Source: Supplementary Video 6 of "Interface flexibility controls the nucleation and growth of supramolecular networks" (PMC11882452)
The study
The authors build three-armed DNA tiles (three-point-star, 3PS, monomers) that bind each other only through weak, directional base stacking at the blunt ends of their arms. They vary arm length (short, 2 helical turns; long, 2.5 turns) and the terminal bases (TATA, GCTA or GCGC, from weakest to strongest stacking), and follow assembly on a mica surface. There are no cells; the material is synthetic DNA.

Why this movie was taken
It is one of six real-time recordings, one per monomer design. This one shows the long monomer with TATA ends. It is high-speed atomic force microscopy in liquid (photothermal off-resonance tapping), imaged immediately after the DNA solution (about 3.8 nM for long monomers) was injected; monomers keep adsorbing from solution. Colour is height: dark is background (0 nm), bright is DNA (about 2 nm). Single panel. The paper gives about 0.4 frames per second; no clock or scale bar is visible in the frames seen, and the file repeats many frames.

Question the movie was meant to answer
How do long TATA monomers arrange themselves on the surface over time, and what shapes, numbers and sizes of assemblies appear?

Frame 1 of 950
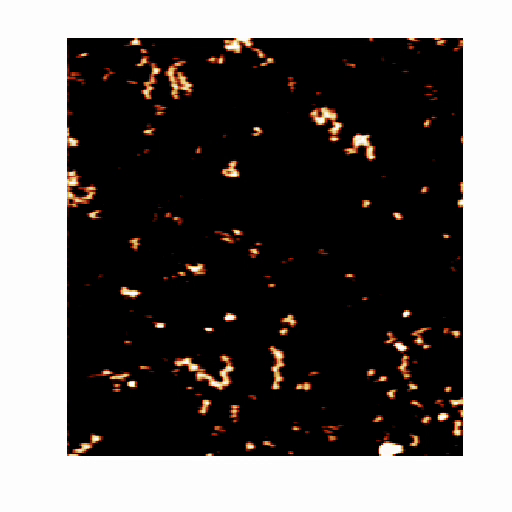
The system is a population of synthetic three-armed DNA tiles settling on mica and joining arm to arm. Each arm is a bundle of duplex DNA with blunt ends, so tiles connect only when two ends meet in line and their terminal base pairs stack. TATA gives the weakest stacking of the set, so each contact should break and re-form easily. Surface-bound tiles must stay mobile enough to find partners, and in related three-point-star systems six tiles can close into a hexagonal ring that extends into a network. The experiment asks whether long-armed tiles with such weak ends reach that order, or stay as chains and irregular clusters.

At this point the surface is sparsely populated and assembly has barely begun. Most DNA sits as isolated specks, probably single tiles or very small oligomers, with wide bare mica between them. A few tiles have already linked into short, zigzag chains, as expected if each uses two of its three arms, and a curved assembly at one edge may be a partly closed loop. I see no extended lattice. Whether these chains formed on the mica or landed preassembled cannot be told from one frame. Faint, broken streaks probably mark loosely held tiles that moved between scan lines.

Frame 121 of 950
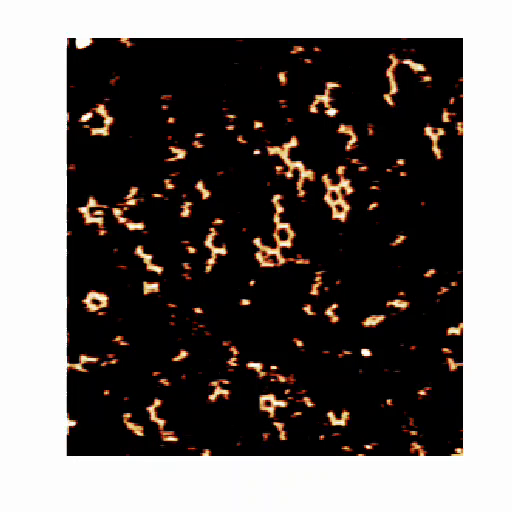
The tiles have begun closing chains into rings and fusing rings into small pieces of network, yet these pieces keep opening again. DNA cover on the mica rises from about 4 to nearly 8 per cent, consistent with continued adsorption, so tiles meet more often. An isolated ring forms first, near the lower edge, and becomes a cluster of about three rings sharing sides, which requires some tiles to use all three arms. That cluster opens into chains and partly re-closes. It and a second cluster at the lower edge then leave view when the imaged field moves, so their absence afterwards is not disassembly. In the upper centre, a strip of rings thickens into a patch of about five or six, then thins to a two-ring piece and a ring with a chain attached. A bright aggregate stays put during that last change, so drift alone cannot explain it.

This fits weak TATA stacking: single contacts probably open readily, while a closed ring holds each member by two contacts and should last longer. Some rings look hexagonal, others five-sided or irregular, suggesting that the long arms bend enough to close at imperfect angles. Open chains and small pieces still dominate, with no extended lattice.

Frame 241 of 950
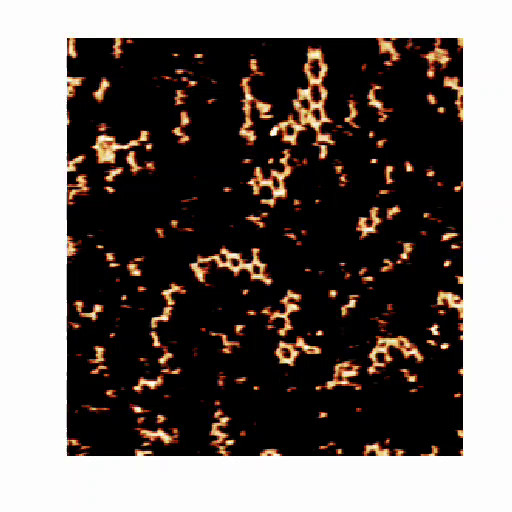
The tiles now build a honeycomb island of several fused rings in the upper centre, and it rearranges repeatedly instead of simply growing. Small ring clusters there close up into a compact patch of about five or six rings sharing sides. The patch loosens into a bent row and then into two smaller ring clusters linked by a chain at most, compacts again, and finally draws out into a staggered row that changes mainly at its lower end. The imaged field also moves partway through, bringing the patch nearer the upper border, but its place relative to the rest of the DNA is kept, so this is one site being remodelled and not one island leaving and another arriving.

Tiles inside a fused patch hold up to three stacked contacts, so they should escape less readily than rim tiles or chain ends; this probably lets the island outlast the lone ring at the left, which disappeared. Elsewhere, a short row of rings and an arched, partly ringed assembly have appeared, while long zigzag chains remain open. Weak TATA ends therefore permit local hexagonal order, but not yet a continuous lattice. Rings near the upper border look stretched because imaging distorts that part of each scan, so their shape does not report arm flexibility.

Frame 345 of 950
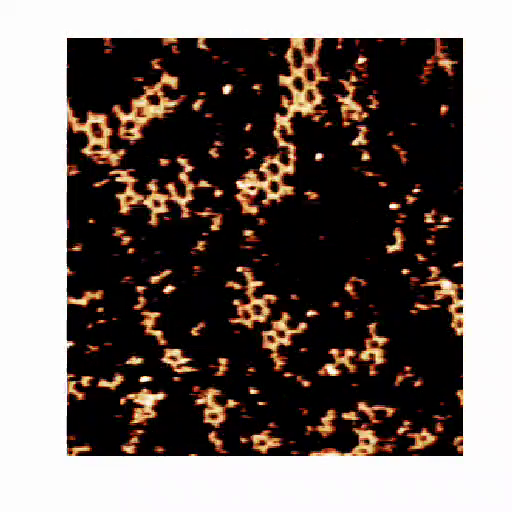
The tiles now hold a honeycomb band in the upper centre through the whole interval, yet they keep remodelling it. The staggered row first joins the cluster below it, making a nearly continuous strip of fused rings that reaches the upper border. The strip then thins at its middle and parts into two multi-ring patches. By the current frame a narrow, chain-like neck with few closed rings links them again. A neck like this hangs on few stacked contacts, so opening one or two probably cuts it, while tiles inside the patches are held by up to three. Whole patches may also shift on the mica.

At the upper left, open chains give way to a row of closed rings, consistent with chain ends folding back or capturing new tiles. Smaller assemblies have mixed fates. The central ring row shrinks to a lone ring that comes and goes, and the long zigzag chain at the left is lost, but in the lower centre a ring with a chain grows into a row of four or five rings. Weak TATA contacts would let tiles leave some small pieces and join others, though adsorption also supplies tiles: DNA cover and the number of closed rings both rise here.

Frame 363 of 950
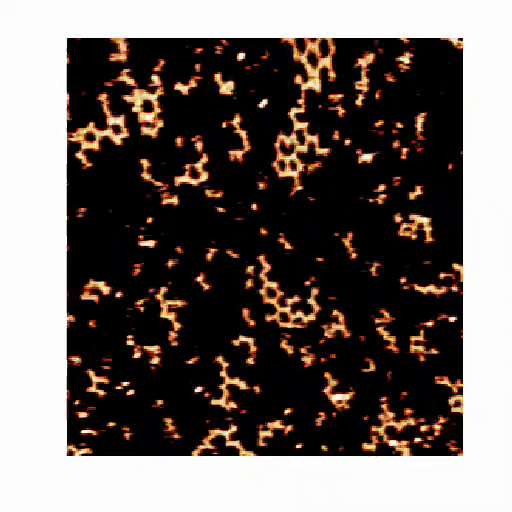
The tiles are breaking and remaking contacts about as fast as each other, so the network turns over without net growth. In the upper-centre band the chain-like neck opens early, leaving two separate honeycomb patches, and later a thin chain bridges them again. This supports the idea that a neck held by few stacked contacts is the weak point. The patches outlast it but are not fixed: the lower one changes from a compact block to a narrower group of rings, and the upper one shows fewer closed rings now, although part of it may have drifted out of view.

The upper-left ring row opens into chains, then closed rings reappear there, now linked in a short row. The ring row in the lower centre persists but ends with an open arc, while a compact ring cluster at the right edge is lost, leaving open chains. Tiles probably both re-stack locally and exchange with mobile neighbours; individual tiles cannot be followed between scans.

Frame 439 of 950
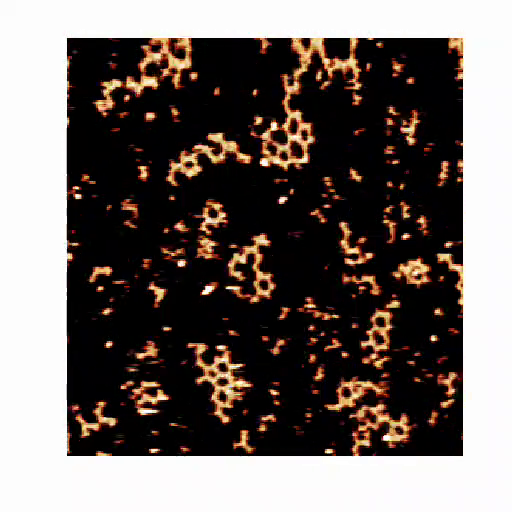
The tiles now seed new honeycomb islands while older ones keep exchanging contacts, so turnover continues alongside local growth. In the lower centre, a branched chain gives way to small ring pieces and then to a patch of several rings sharing sides. Tiles arriving by adsorption or surface diffusion probably stack onto open arms there, although a drifting piece could contribute. At the lower right, a two-ring piece appears late and then stays at the same spot.

In the upper centre, the band fuses into a long strip, then a compact, roughly round island stands alone before strips link it to the upper border again. It ends as a multi-ring patch on a thin neck, which supports necks as the usual breaking point and shows that the cut is reversible. Its rings look uneven, but this part of each scan is stretched, so their shapes are not good evidence for five- or seven-tile closures.

The upper-left assembly opens into a ring with a long tail, then becomes a curved row of rings and finally a cluster at the border. The central assembly gains and loses neighbours and ends as an irregular loop, yet from early in the interval at least one of its rings is found at nearly the same place in almost every scan. Closed rings can therefore outlast the chains attached to them.

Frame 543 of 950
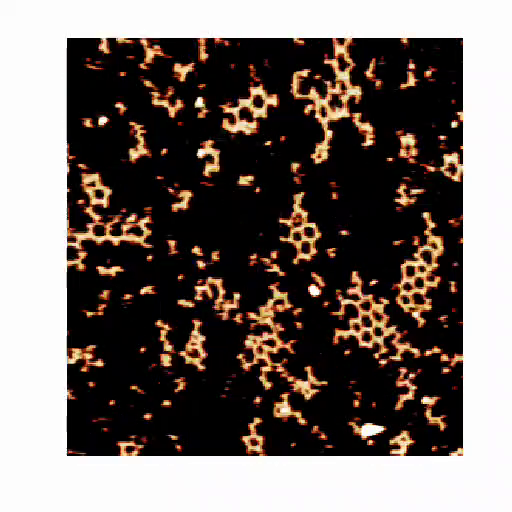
The tiles now pack into larger, more regular honeycomb islands, as expected if weak stacking lets poorly placed tiles leave and re-bind. At the lower right, the two-ring piece keeps its place while rings are added near it, and with an irregular cluster it gives way to growing patches that link into a long diagonal strip. In the last step the imaged field moves, and where the strip lay there are now two compact islands of roughly seven or more mostly hexagonal rings, with bright material gone from between them. The strip probably broke at its thin middle and its tiles re-stacked into shapes with more three-contact members, although some time may have passed during the move and adsorption or drifting pieces could also have contributed.

Growth is still not secure. The lower-centre island first extends into a strip, then falls back to open chains before a ragged patch forms nearby. The upper-centre band thickens into a ladder of rings, thins to a neck, and ends as a branched cluster with dangling chains, part of it now beyond the field's edge. The central loop becomes a changing ring row and finally a compact patch of a few rings, built around a ring site that is occupied in almost every scan, so a small assembly can last and mature.

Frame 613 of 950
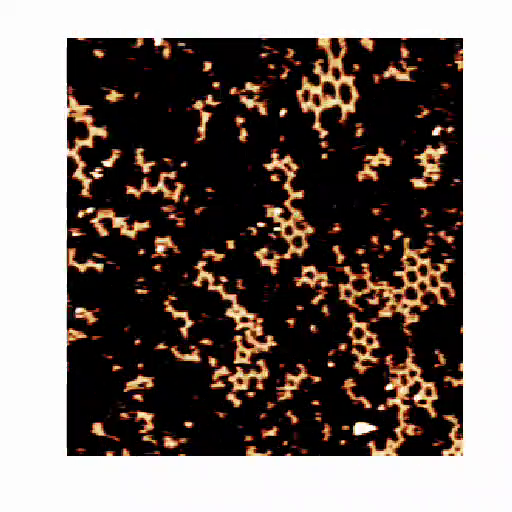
The tiles keep remodelling two neighbouring islands at the lower right, so compact patches survive while their shape and rim change. One island first rounds up into a larger honeycomb while its neighbour thins to a strip. The strip then gives way to a compact patch that persists, whereas the first island narrows, lengthens, recovers to a large block late on, and then breaks into smaller ring pieces, one joined to the patch by a ragged bridge. The ring numbers of the two islands do not rise and fall in opposition from scan to scan, so direct exchange between them is possible but not shown; adsorption and free tiles on the mica could equally feed either one.

The upper-centre cluster, branched before, closes its dangling chains into a honeycomb patch, so it also gained order; its unequal, elongated rings lie in the part of each scan that is stretched. The central patch draws out into a column of rings and ends with a few rings on an open chain, with one ring site occupied in nearly every scan.

At the left, the ring row opens, passes through a tangled cluster, re-forms a short row of rings, then breaks into open pieces. Rows offer few three-contact sites, which probably explains why this one is less durable than compact patches.

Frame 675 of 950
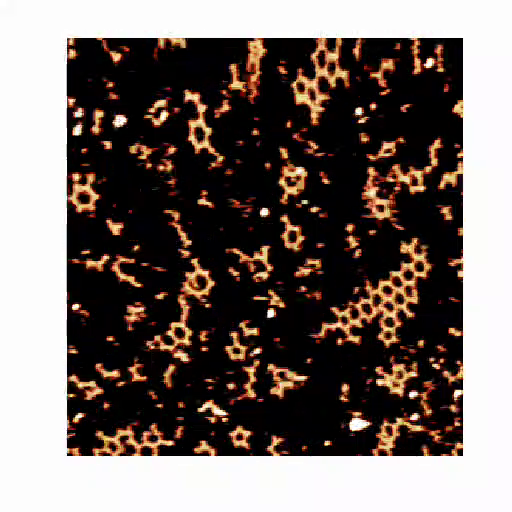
The tiles at the lower right now merge separate islands into one larger, better-ordered honeycomb. The patches first trade shape, one lengthening as the other shrinks, then press into a crowded cluster that opens again into two patches with a gap between them. They then rejoin, ending as a diagonal island of roughly a dozen rings, mostly hexagonal and aligned in straight rows. Across the field, DNA cover stays near 16 per cent and the total number of closed rings does not rise, so the larger island reflects rings gathered together more than new DNA. Weak TATA contacts probably allowed this: tiles at a mismatched junction can let go and re-stack until both patches share one orientation. Whole-patch sliding may also have helped.

Small assemblies differ in how long they last. The tangled lower-centre cluster falls apart into chains, and the central ring column lengthens, then breaks into two lone rings, although one of its ring sites stays occupied almost throughout. Several isolated rings now stand elsewhere, one enclosing material that may be a trapped tile, while a ring cluster appears along the lower-left border. The upper-centre patch persists but ends narrower.

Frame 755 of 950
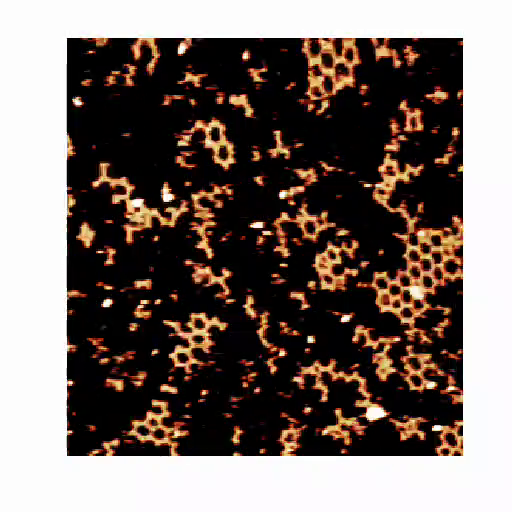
The tiles at the lower right now concentrate into one large honeycomb, the clearest sign so far of coarsening under weak stacking. It grows from about eleven to about sixteen closed rings while total DNA cover stays near 16 per cent, so the growth probably draws mainly on tiles and pieces already on the mica. The diagonal island first sheds its thin tail as a small ring cluster, briefly reconnects to it, then becomes a compact block of regular hexagons. From there it gains rings at its upper and lower rims and joins ragged network below. By the current frame that lower part has reverted mostly to chains and a small ring piece, while the ordered core remains, partly cut off by the field's edge after a small field shift.

Core tiles probably stay because three contacts must open before one escapes, whereas rim tiles come and go.

The upper-centre patch also becomes broader and more compact. Small assemblies vary in fate. Near the centre, a two-ring chain grows into a disordered cluster, then gives way to two pieces, and the lone ring at the left border disappears. At the upper left, by contrast, a single ring stays closed at one place in every scan until just before the end and gains neighbours late on, so closure alone can hold a ring for minutes. Large and small assemblies still coexist, without a continuous lattice.

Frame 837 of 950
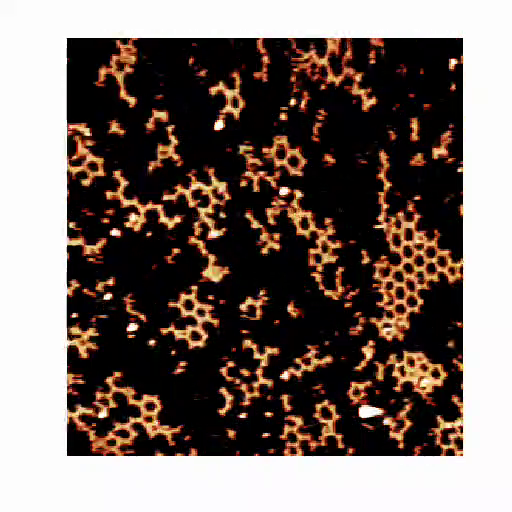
The tiles hold one large honeycomb at the right at roughly fifteen to twenty closed rings through almost the whole interval, so its growth has levelled off, while the smaller assemblies around it cycle between rings and chains. The island first elongates and joins ragged rings below, then detaches from them. It merges with them again into a tall network and briefly thins above into a strip. It ends as a compact block of roughly twenty aligned hexagons, with a chain on its upper rim and a separate patch below. Its edge probably gains and sheds tiles and pieces at similar rates while the three-contact interior mostly holds, though even this island is reshaped.

Small size does not mean quick loss. Near the centre, a ring stays closed at one spot in every scan although the chains and rings attached to it change. The upper-centre patch, stretched and clipped by the field's edge, shows closed rings in one scan and open arms in the next, so its open look now is a flicker, not a lasting loss of order. The lower-left cluster grows into a compact honeycomb, then loosens into chains with a few rings. Weak TATA stacking thus makes ordering reversible, mostly at rims and chain ends, and coarsening remains local.

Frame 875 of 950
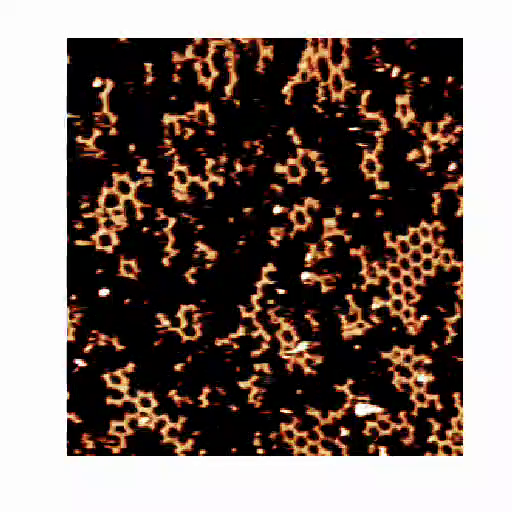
The tiles now keep the large right-hand honeycomb without expanding it, as expected if capture and loss at its rim roughly balance. The island briefly links upward to a chain and later runs down into the lower rings. It ends detached again, with a narrow lower tip but a core of aligned hexagons, while the lower patch has become a thin ring row. Those links probably rested on few stacked contacts, whereas the core holds by three per tile.

At the left, rings scattered along a chain gather into a network of several fused rings, which then shrinks to a curved row of about four, with a lone ring nearby. Above the big island, a closed ring appears early and stays in nearly the same place while its attached chains change, and a second ring to the left of the island never opens. Each may be one ring, suggesting that closure alone can protect a small assembly, though tile exchange would be invisible. The upper-centre patch continues to alternate between closed rings and open arms at the clipped border.

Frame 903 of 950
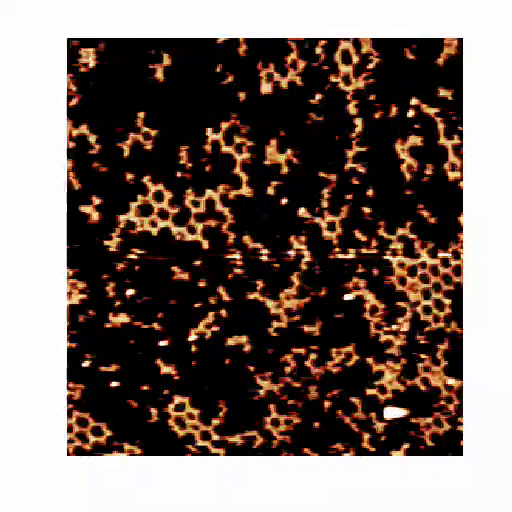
The tiles keep the big right-hand honeycomb alive by reshaping it, with no sign of steady growth. It stretches into a diagonal strip reaching toward a chain of rings, contracts to a compact block of aligned hexagons, then lengthens again to the field's edge. Its final rightward displacement is largely a field shift, since the bright aggregate and a nearby ring move with it, so its true size is now hidden. Its core probably persists through three-contact packing, while rim tiles re-stack.

Closure protects some rings but not all. Left of the island, a ring stays closed throughout while its attached chains change. The ring above the island gains a neighbour, then gives way to open chain, so the protection I suggested there was temporary.

At the left, tiles compact into a cluster, open, and end as a broader patch with an irregular, non-hexagonal ring, consistent with bendable long arms. The lower-right patch thickens into a honeycomb, then ends as disordered clusters and chains. Ordering therefore remains reversible.

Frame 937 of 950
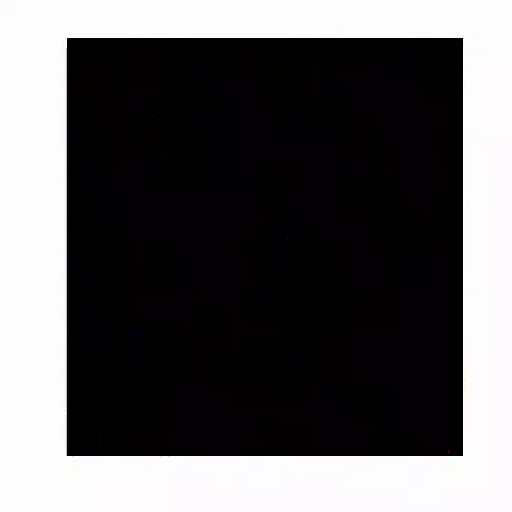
The tiles are still trading contacts in the last scans before imaging is interrupted, with order rising in one island as it loosens in another. The blank frame is not disassembly, since even the long-lived bright aggregate vanishes with everything else; it shows only that nothing was recorded.

Before that, the left network loses its irregular ring as its tiles compact into a cluster, opens to about four rings joined by a chain to neighbouring assemblies, and closes up again into a small patch of several rings. One of its rings is found at the same place in every readable scan, so the reshaping happens around a lasting centre. Meanwhile, rings at the upper border lose and regain members, then form an aligned honeycomb block, and the disordered lower-right clusters gain regular hexagons. Released tiles may feed these gains, though adsorption or incoming pieces could too. The large right-hand island survives but is narrower in view, partly cut off by the field's edge.

Long TATA tiles thus reach repeated, reversible local hexagonal order, leaving islands, lone rings and chains together without a continuous lattice.

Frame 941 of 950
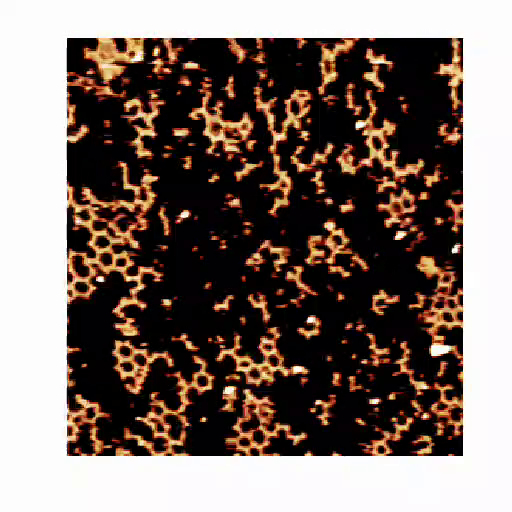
The tile network is still assembled after the blank, so the gap was in imaging, not in the DNA. Surface DNA could not plausibly vanish and rebuild this fully within a few scans. The imaged field has moved, by about a sixth of its height and an eighth of its width: the bright aggregate and several ring patches along the lower part reappear higher and farther right. The large right-hand honeycomb and the block at the upper border have therefore passed mostly or wholly out of view, and their absence is not loss. The honeycomb island of about ten rings at the left edge comes from mica that was outside the field before, so it is not new growth.

The tiles again show the mixed state of weak stacking. Compact patches of a few rings lie along the lower part and at the right edge, and mostly open chains with few rings fill the upper half. The left island combines regular hexagons with larger, elongated rings and a ragged, chain-like upper rim, consistent with flexible long arms and loosely held rim tiles. A flat, ringless mass at the upper left is probably crowded or unresolved DNA. There is still no continuous lattice.

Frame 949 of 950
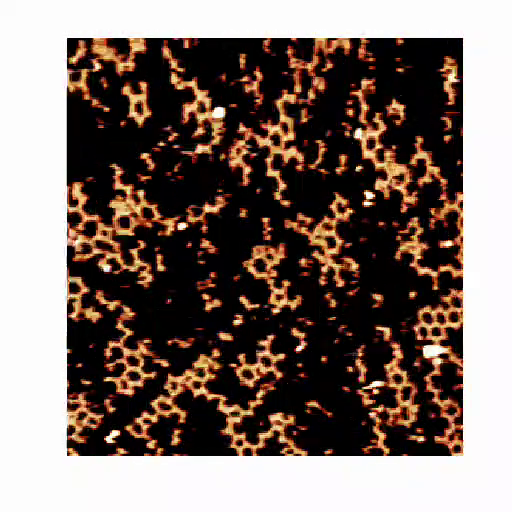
The tiles end the recording still exchanging order for disorder, with no approach to a settled lattice. The left island first tightens into a more regular honeycomb, then loosens step by step over the last few scans: its lower part separates first, its rings then become unequal, one ends nearly square, and a chain carrying a small ring extends from its side. Such strained closures probably rely on bendable long arms and may be intermediates in re-stacking. The stationary bright aggregate at the right argues against drift as the cause.

Tiles at the right edge move the other way, forming a small block of aligned hexagons. The bottom-centre patch opens into chains with a few rings, while a diagonal ring row appears to its left. In the upper centre, chains gain several closed rings.

The ringless mass at the upper left resolves into a thick-walled loop, then fragments of chain, so it was probably unresolved, mobile network. Overall, long TATA tiles reach a dynamic mixture of chains, rings and honeycomb islands, whose local order is repeatedly lost and rebuilt.

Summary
Three-armed DNA tiles adsorb to mica, move across it, and join where blunt arm ends stack. TATA contacts are weak, and they open and re-form throughout. The file has no clock and appears to show most scans twice, so its 950 frames are about 475 scans, or roughly 20 minutes at the paper's 0.4 frames per second. At frame 1, tiles were mostly single specks and short chains. Between frames 1 and 121, chains closed into rings and a patch of five or six fused rings formed. By frames 241–363, honeycomb bands were splitting and rejoining at thin necks. From frame 543, compact islands stood at the lower right. They merged by frame 675 into about a dozen rings and reached about twenty closed rings by frame 760, then were reshaped without further growth, later partly hidden by the field's edge. The imaged field jumped several times (near frames 17, 99, 199, 363, 543, 755, 903 and across the blank at 937–939), so some apparent losses were views moving. DNA cover rose from about 4 to 22 per cent, and chains, rings and islands still coexisted at frame 949. Tiles in compact interiors probably persist because three contacts hold them, while rim tiles exchange.

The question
The movie answers partly. Long TATA tiles first form chains and small oligomers (frame 1), then isolated and fused rings (frames 25–363), then honeycomb islands of a few to about twenty rings (frames 675–875). Closed rings in view rose from about one (frames 1–40) to 14 (301–345), 27 (581–613) and about 40 (757–875). The largest island averaged two to four rings up to frame 345, six or seven at 545–613 and about nineteen at 757–800. These counts miss blurred or clipped rings, so they show trends and not exact sizes. Order is local and reversible: islands split, merge and open into chains, and frame 949 still shows a mixture without a continuous lattice. A clipped, shifting field, the imaging gap and continuing adsorption prevent reliable rates. This movie alone cannot show how arm length or end sequence matters. The long GCGC recording, with the strongest ends, also shows chains, rings and honeycomb patches, and its successive scans resemble each other only somewhat more (correlation about 0.6, against 0.5 here), so weak ends should not be credited with all the turnover.

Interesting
First, the lower-right patches merged into one aligned lattice (frames 613–675) that grew until about frame 760. Through frame 740 total DNA cover stayed near 16 per cent, which suggests coarsening from tiles already on the mica. Weak contacts may let mismatched junctions anneal. I am fairly confident of the merger, less so of the mechanism, since sliding or local adsorption could contribute. Faster imaging of two differently tagged tile populations, after rinsing away free tiles, would separate these.

Second, survival did not follow size alone. Islands often parted at narrow necks while compact cores lasted (frames 345–439, 755–875), yet some single rings stayed closed at one spot in nearly every scan: in the centre (387–541), at the upper left (675–753) and left of the large island (757–899). Closure may protect tiles by giving each two contacts, or particular mica sites may hold them; tile exchange within a ring would be invisible. Repeating on fresh mica and tracking tagged tiles would test this, as would checking whether repeated tip scanning speeds breakage elsewhere.

Third, odd-shaped rings need care. Rings near the top of each scan look about 1.6 times taller than wide, those near the bottom about 0.9, and the long GCGC movie shows the same stretch at the top, so the uneven rings of the upper-centre patch are mostly an imaging effect. Irregular rings lower in the field (frames 903, 949) may still reflect bendable long arms. I am unsure; imaging in both scan directions, plus stiffer-armed tiles, would test this.

